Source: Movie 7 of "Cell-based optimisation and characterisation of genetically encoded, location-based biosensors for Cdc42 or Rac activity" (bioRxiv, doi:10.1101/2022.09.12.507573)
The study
The authors build and test fluorescent sensors that are meant to report active Rho GTPases (Cdc42 or Rac) by changing their location in living cells. One Cdc42 sensor design joins the red fluorescent protein dimericTomato to WASp(CRIB), a Cdc42-binding domain.

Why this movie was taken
It is the control for movies of that sensor. A SUM159 breast cancer cell expresses dimericTomato alone, without the Cdc42-binding domain, and is treated with the phorbol ester PDBu (1 µM), used in the study to induce invadopodia (F-actin-rich protrusive structures). Single panel, TIRF microscopy, which mainly shows fluorescence close to the coverslip. The display is inverted grey: darker means more fluorescence. The printed clock (min:s) runs from 00:00 to 30:00 over 181 frames, about 10 s apart; the label "+ PDBu" marks the treatment. No scale bar is visible in the first and last frames. No separate marker for actin or invadopodia is shown.

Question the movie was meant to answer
How is untagged dimericTomato distributed in the cell before and after PDBu, and does its distribution or the cell's shape change over time?

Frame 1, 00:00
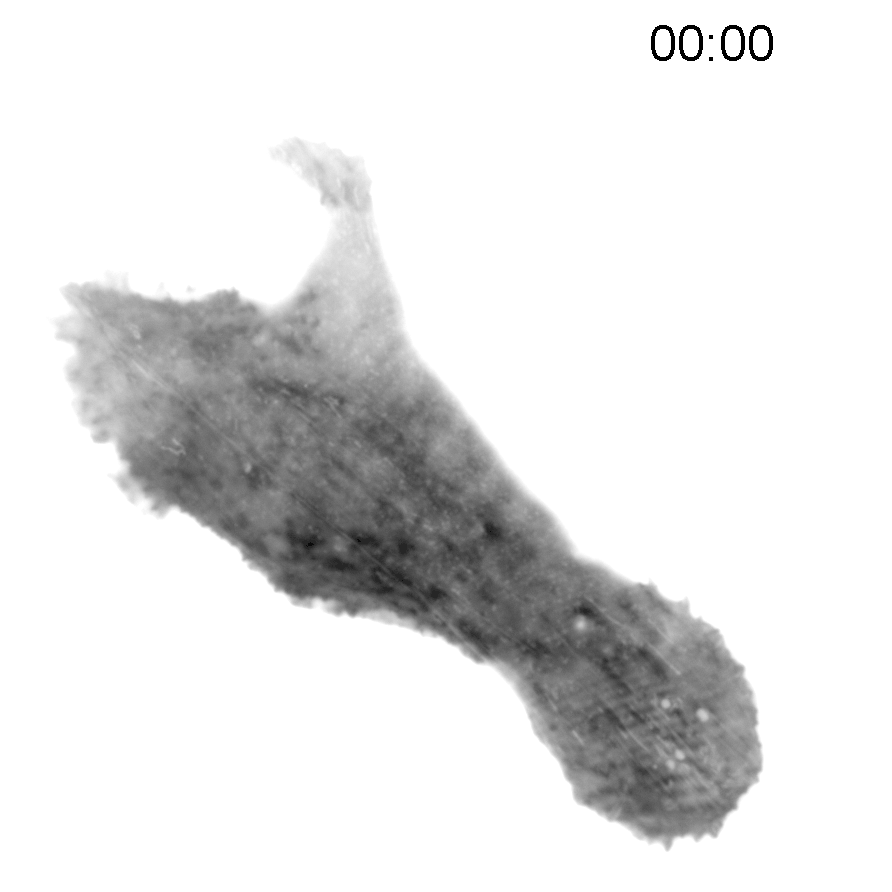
This SUM159 breast cancer cell is filled with dimericTomato that lacks the Cdc42-binding CRIB domain, so the protein should diffuse through the cytosol and ignore active Cdc42. In TIRF its signal reports how much accessible cytosol lies within a thin layer above the coverslip, which depends on how closely the cell is attached and what excludes the protein. PDBu, a diacylglycerol mimic, is known to activate protein kinase C and, in cells like these, to drive actin remodelling into invadopodia. The control asks whether that remodelling alone can redistribute a passive protein and so mimic Cdc42 activation.

No PDBu label is shown yet, and the cell is spread and elongated. Two broad ends with ragged, finely spiked margins flank a narrower middle, whose smooth, inward-curving sides suggest contractile tension between adhesive regions. A side process gives weak signal, probably because it is thin or partly lifted from the glass. DimericTomato fills the cell body unevenly, with diffuse denser patches but no discrete, dot-like enrichment that stands out as invadopodia. Straight pale lines along the cell's long axis probably mark stress fibres displacing cytosol, and the round pale spots are probably vesicles or vacuoles that exclude the protein.

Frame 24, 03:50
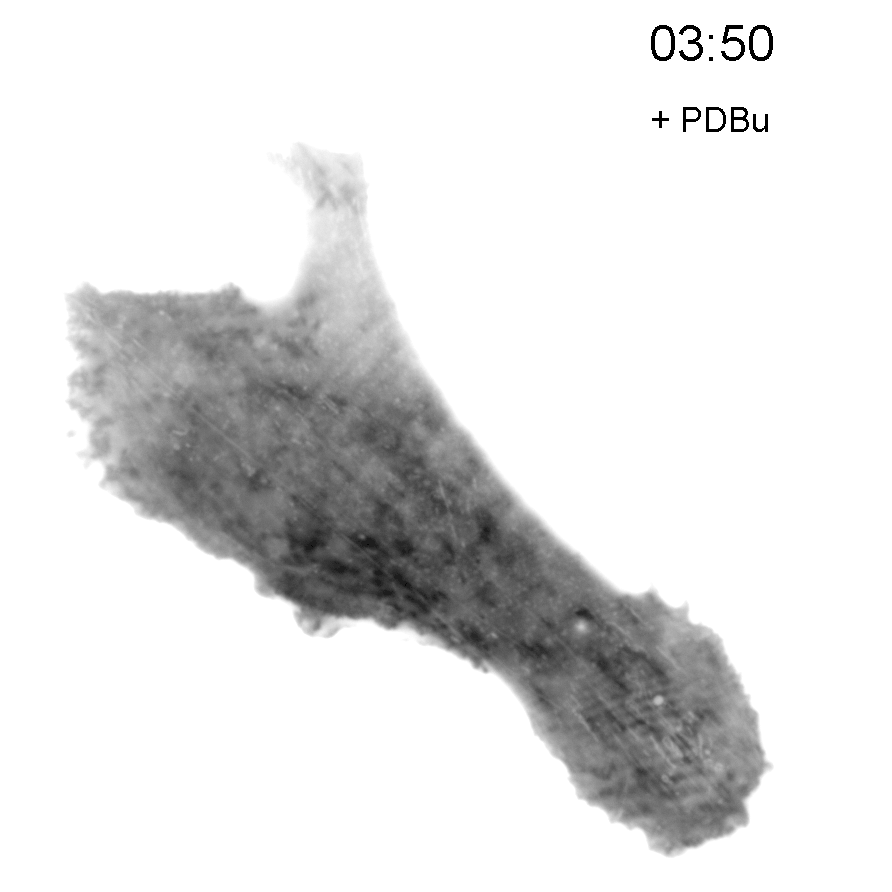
PDBu is marked as present from 01:30, but within its first two minutes or so the passive dimericTomato does not reorganise. The denser patches keep nearly the same places, and no discrete dots or edge enrichment appear that could be mistaken for Cdc42-driven recruitment. This suggests that local cell thickness and closeness to the glass still set the pattern.

The cell's long side between the side process and the rounded end draws inward into a smoother curve, probably through actomyosin tension along an edge held at its two ends. It retreats at about the same rate before and after the label, so the drug did not start it. On the opposite side, the gaps between spikes near the broad end fill in, so that flank becomes smoother, mostly before the label. Farther along, a small flap with a pale centre appears and vanishes at 00:30 to 00:50. A similar, larger one emerges there after the label and lasts longer, probably a local ruffle. Ruffling here therefore predates treatment, though PDBu may prolong it. Several vesicle-like exclusions in the rounded end disappear or move out of the TIRF layer.

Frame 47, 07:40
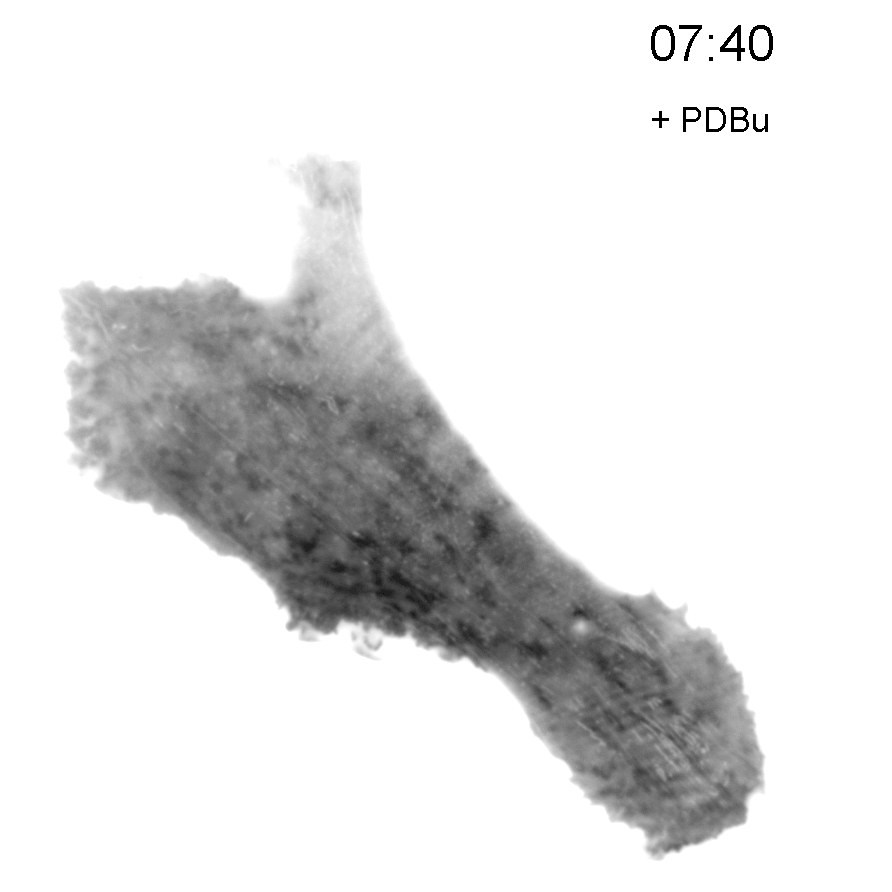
With PDBu present for about six minutes, the cell is remodelling its margins, but passive dimericTomato still shows no invadopodium-like dots. Its dense central patches largely persist, and their signal relative to the rest of the cell is unchanged, so edge activity has not redistributed the cytosolic pool near the glass.

The small lobe is replaced by faint, folded flaps along the concave margin, which change shape repeatedly and form loops by 07:40. This supports the ruffling reading: thin, actin-driven sheets probably extend and fold back without attaching firmly. They carry weak signal, as expected for little cytosol within the TIRF layer. The largest change of outline is on the opposite side, where the long smooth edge keeps drawing inward at close to its earlier pace, as expected for sustained contraction with slow loss of adhesion. Near the flaps, the flank of the broad end draws inward, while its ragged outer margin advances slightly and the side process shortens a little.

In the rounded end, one vesicle-like exclusion disappears by 05:40, and parallel pale lines become clearer, possibly because stress fibres press closer to the glass and displace cytosol.

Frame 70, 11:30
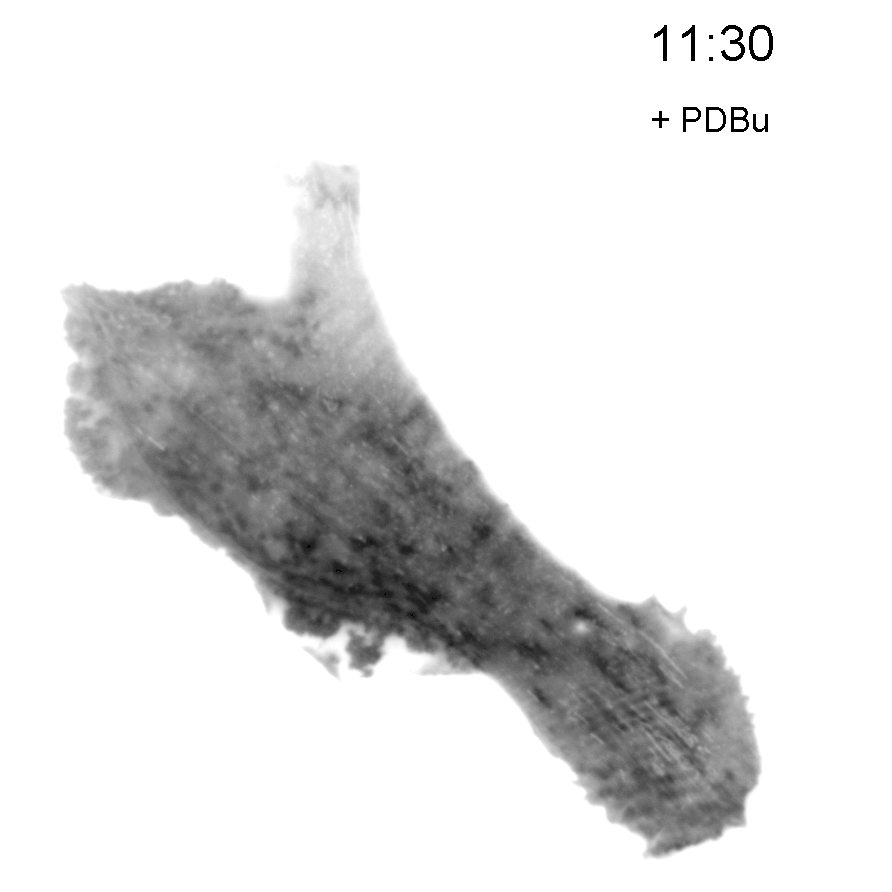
The cell is now building a more persistent protrusion from its concave margin. Where the flaps folded back earlier, a thin sheet spreads from about 09:00, and a narrow dimericTomato-rich lobe grows into it from the cell body and persists to 11:30. Cytosol has probably filled this part as it thickened or settled against the glass, whereas the surrounding sheet stays pale because it is thin or lifted. The earlier idea that these sheets do not attach firmly may therefore no longer hold here. Faint sheets also extend on either side, partly filling the concavity toward the rounded end.

For the control this matters: a passive protein can become locally dense at a new protrusion without binding Cdc42. The central patches largely keep their places, and no invadopodium-like dots appear.

The broad end's ragged outer margin fills out into smoother, rounded lobes, consistent with lamellipodial spreading, perhaps promoted by PDBu. In the rounded end, pale stress-fibre-like lines lengthen and sharpen.

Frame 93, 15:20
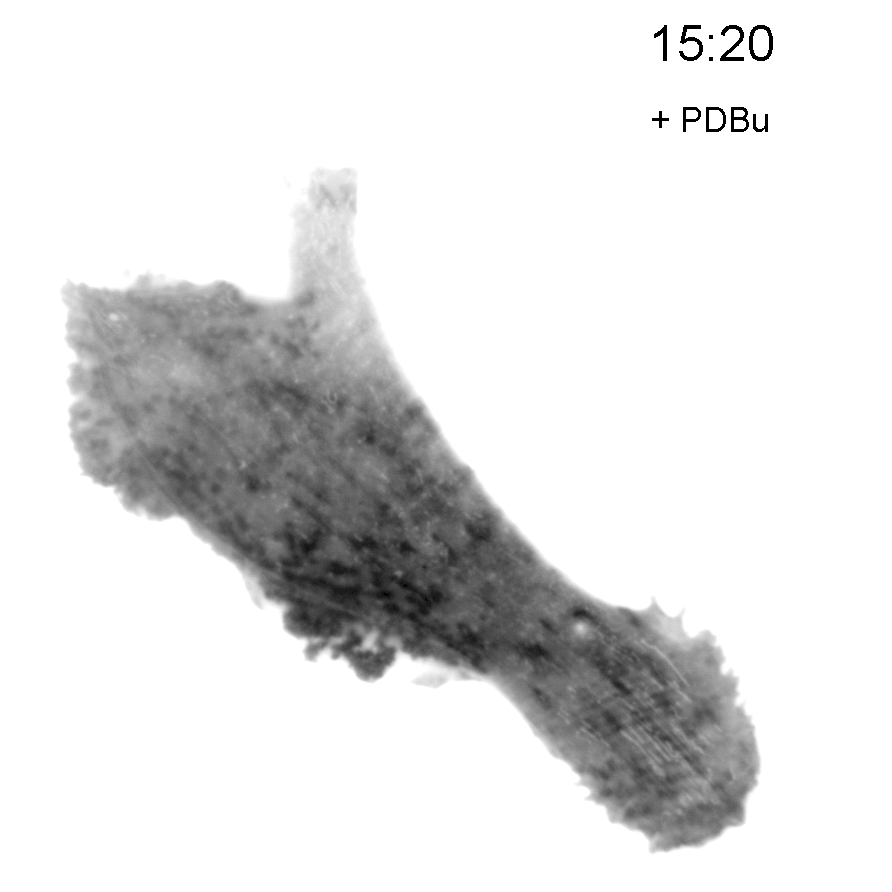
The cell is consolidating the protrusion on its concave margin instead of withdrawing it. The narrow lobe of 11:30 broadens into a knobbly, dimericTomato-rich outgrowth by about 13:20, and by 15:20 further dense patches fill much of the gap beside it. Cytosol is probably entering the earlier sheet piecemeal as parts thicken or settle on the glass. Toward the rounded end, faint flaps keep changing shape without filling, so ruffling continues beside the more stable part.

This strengthens the control's warning: a passive protein can match the cell body's signal at a new protrusion through volume and contact alone. Elsewhere the dense patches largely hold their places, and no invadopodium-like dots appear after more than 13 minutes in PDBu.

The broad end's outer margin stops advancing and draws in slightly, while its adjoining flank bulges, so the earlier spreading was local and temporary. The stress-fibre-like lines and one round exclusion persist in the rounded end.

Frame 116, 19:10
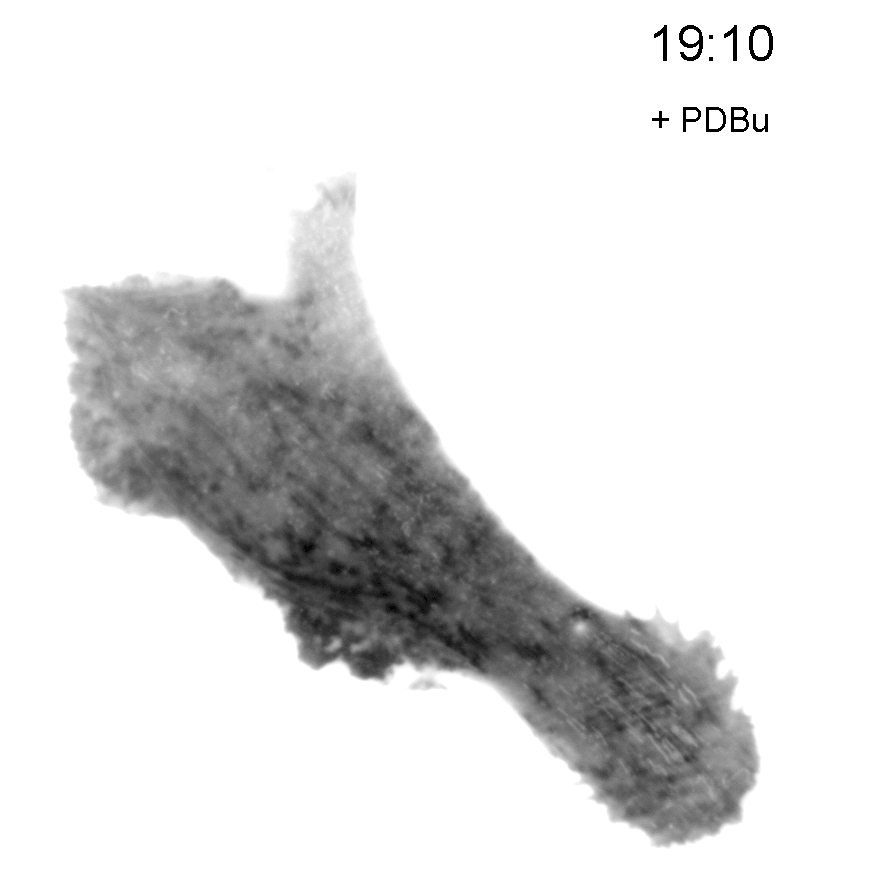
The cell is now settling its new protrusion rather than extending it. The dimericTomato-rich outgrowth keeps roughly the same reach, but its gaps shrink: the separate knobs of 15:20 merge by 19:10 into a more continuous lobe with a few small pale holes. Cytosol is probably filling the last thin or lifted parts of the former sheet, and the lobe's signal reaches only about 1.15 times the cell's median, still below the neighbouring dense band. The faint flap toward the rounded end still changes shape without filling, so ruffling continues there.

A few dense patches in the band beside the protrusion stand alone as rounded spots, but they sit among older patches and the band's contrast does not rise, so local volume or contact remains the simplest cause. Without an actin marker, though, invadopodia beneath them cannot be excluded.

Elsewhere, the long smooth edge continues to draw inward, and retraction now clearly exceeds spreading, so the cell's footprint begins to shrink while the signal over its whole attached area rises slightly. The broad end extends a faint fringe at the corner of its flank, the side process narrows at its tip, and notches deepen between spikes in the rounded end, consistent with local retraction between adhesions.

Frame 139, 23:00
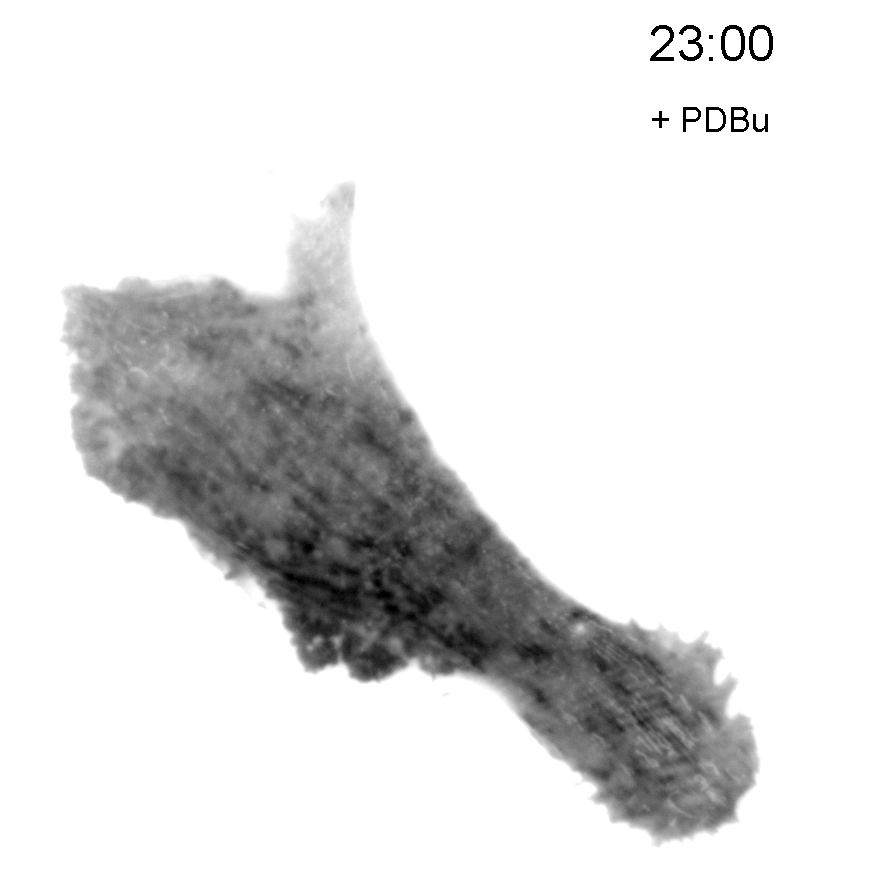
The cell is still remodelling its protrusion, and the filling is reversible. The lobe's gaps are nearly closed around 20:40 to 21:00, then pale gaps reopen inside it around 21:40 to 22:20 and partly close by 23:00, while its reach hardly changes. Parts of the underside probably lift and resettle, or exclude cytosol for a time. Toward the rounded end, the margin where flaps had only ruffled now carries a small, dense third lobe, so cytosol is entering there too. On the other flank, where faint flaps came and went earlier (18:30 to 20:00), a larger one recurs from about 21:40, nearer the broad end.

Beside the protrusion, the compact patches persist among older patches, with little change in contrast. Volume or contact remains the likeliest cause, though invadopodia cannot be excluded without an actin marker. No widespread dots form after at least 21 minutes in PDBu.

Elsewhere, the long smooth edge keeps retreating, the side process narrows further at its tip, the broad end loses its faint lower fringe, and a notch in the rounded end deepens, suggesting continued retraction.

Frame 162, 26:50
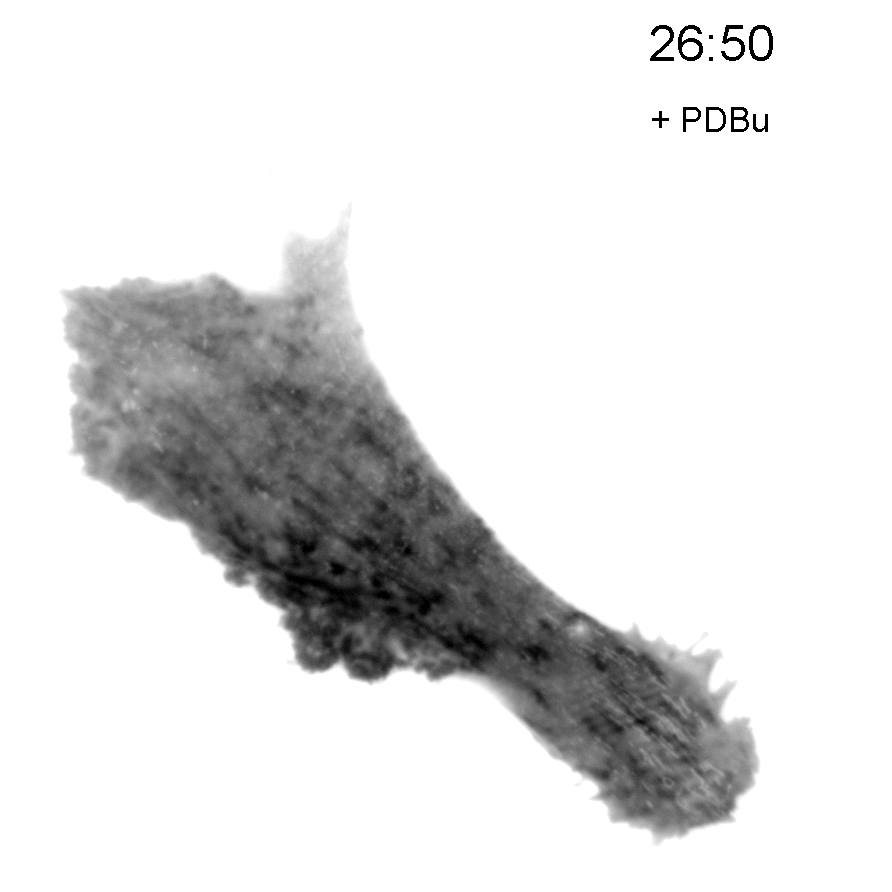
The cell is now repeating the same fill sequence at a second site while its first protrusion holds its reach. On the flank toward the broad end, the faint flap present at 23:00 curls by 24:00 and gives way from about 24:20 to a small dimericTomato-rich knob, which persists to 26:50. A thin ruffle has probably thickened or settled on the glass and taken in cytosol, as the earlier lobes did. Within those lobes, pale gaps keep shifting and leave denser rims, supporting the view that contact and filling are reversible.

The side process shortens slowly, then its dense tip fades and narrows within about a minute from 25:40, leaving two faint horns joined by an inward curve by 26:50. This probably reflects tension between remaining adhesion points as the tip detaches. The long smooth edge strung from it continues its steady retreat, the largest loss of area in this interval. The rounded end keeps its notches and thin spikes, with its stress-fibre-like lines intact.

The compact patches beside the protrusion largely persist without spreading. After about 25 minutes in PDBu, passive dimericTomato still mainly follows cell shape and contact.

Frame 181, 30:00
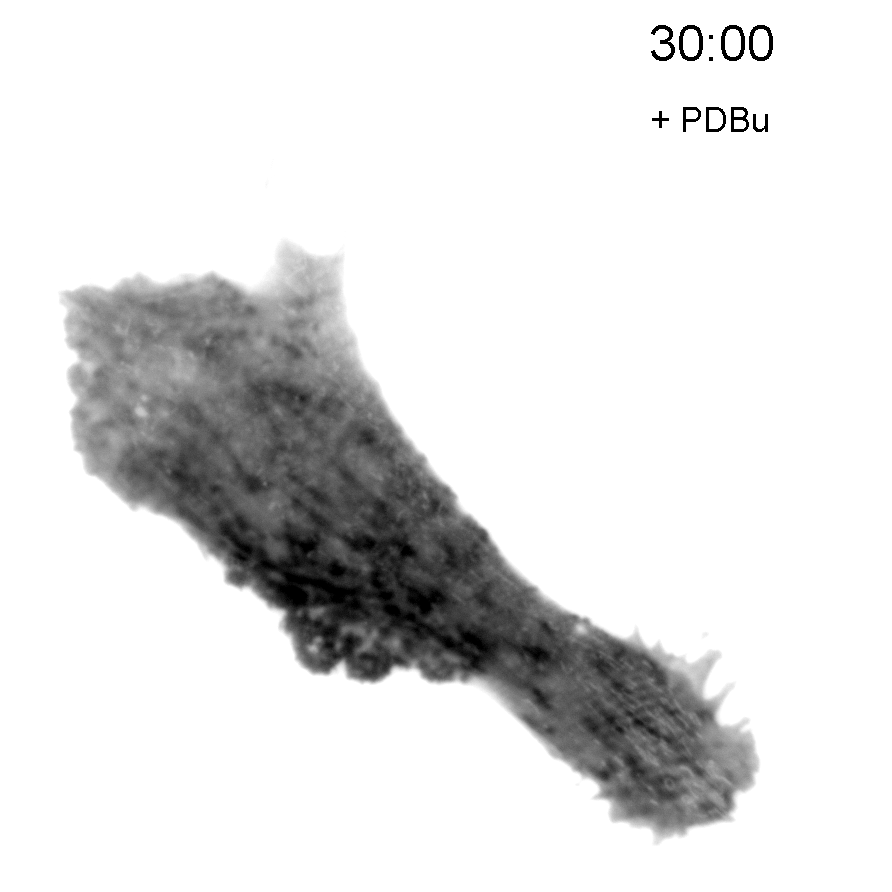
The cell is losing part of its hold at the side process. The process's taller horn shrinks from the start of the interval and is nearly gone by 29:00, leaving a short, blunt end. The long smooth edge strung from it goes on drawing inward no faster than before, so losing this tip did not set off a recoil; the edge had been retreating since before PDBu. From about 29:00 it becomes uneven, with a shallow bulge midway, perhaps where it meets a more firmly attached point or loses some tension.

The protrusion keeps its reach. Its third lobe fills into a rounder, denser shape, while pale holes persist within the older lobes, so filling remains local and incomplete. The small knob and the rounded end's stress-fibre-like lines persist.

Over 30 minutes the cell's footprint has shrunk by about a tenth while its median signal has risen by about a fifth, so dimericTomato has become denser nearly everywhere rather than concentrating at one site. The main lobes carry about 1.2 times the cell's median, no more than the dense band beside them. In the paper's sensor movies, by contrast, the CRIB-tagged protein gathers into knobbly patches several times brighter than the cell's median. Modest density at a protrusion would therefore not demonstrate Cdc42 recruitment, but strong enrichment is not reproduced here by cell shape and contact.

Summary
This SUM159 cell carries dimericTomato without the Cdc42-binding domain. In TIRF the protein therefore reports mainly how much cytosol lies close to the coverslip. At 00:00 it fills the spread cell unevenly, and the pale lines and round spots are probably stress fibres and vesicles that exclude it. PDBu is marked from 01:30, but dimericTomato shows no prompt redistribution. The cell instead changes its margins, some of which were already moving: a small ruffle appears on the concave margin at 00:30 to 00:50, and the long edge is already drawing inward.

Faint, folding ruffles occupy the concave margin by 07:40. From about 09:00 to 15:20, cytosol fills part of a sheet there, probably as it thickens or settles on the glass. This becomes a lobed protrusion that keeps its reach to 30:00, while pale gaps inside it open and close. A smaller knob forms nearby after about 24:20. Throughout, the long edge retreats at a nearly steady rate, probably through actomyosin tension and loss of adhesion, and accounts for most of the lost area. The side process shortens, loses its dense tip around 26:00 and ends as a blunt stump. The rounded end narrows, leaving spikes between notches. The footprint shrinks by about a tenth, mostly after 15:00, while the median signal rises by about a fifth.

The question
Largely answered for distribution. Untagged dimericTomato is diffuse but patchy before PDBu (00:00) and remains so afterwards. The brightest 1% of the cell stays at about 1.6 times the median from 00:00 to 30:00. New lobes gain signal, from about 0.8 times the median at 11:30 to 1.0 at 15:20 and about 1.2 from 23:00, but never exceed the dense band beside them. That band darkens no more than the rest of the cell, so its late density is part of a general rise that shrinkage, closer contact or focus could explain. In the paper's CRIB-sensor movies (Movies 5 and 6) the same ratio rises to about 9, 7 and 3 to 4 in three cells, as signal gathers into knobbly patches. The contrast supports the sensor's enrichment being more than cell shape, within the limits of few cells of different shapes.

Cell shape clearly changes, but the movie cannot assign this to PDBu: the baseline lasts 90 seconds, the edge retreat predates the drug, and there is no untreated comparison. The lobes resemble some sensor-rich lobes in Movie 5, but without an actin marker it cannot be shown that they, or any patches here, are invadopodia.

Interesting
1. Ruffles fold into loops (07:40), and the later lobes contain pale holes with dense rims (23:00, 30:00). The holes could be macropinocytic cups, lifted membrane or actin-rich zones excluding cytosol. Another phorbol ester promotes macropinocytosis in HeLa cells expressing γPKC (PMC3978357). I am confident of the holes, not their cause. Fluid-phase dextran, a membrane marker and LifeAct, imaged together, would separate these.

2. Compact patches in the band beside the protrusion persist among older ones, and their contrast does not grow after PDBu. They are most simply thicker or closer-contact regions, though cytosol above invadopodia is not excluded. Cortactin or Tks5 imaging with a gelatin-degradation assay would test invadopodia; ratioing to a second inert fluorescent protein would test volume and contact.

3. The cell protrudes on one side while its opposite edge retracts, yet stress-fibre-like lines persist in the rounded end. Tension and adhesion may be regulated locally. The retraction is clear and began before PDBu at much the same rate, so the drug is unlikely to have started it; whether the drug helped sustain it is unknown. Paxillin and myosin imaging, with vehicle, PKC-inhibitor and ROCK-inhibitor controls, would test this.

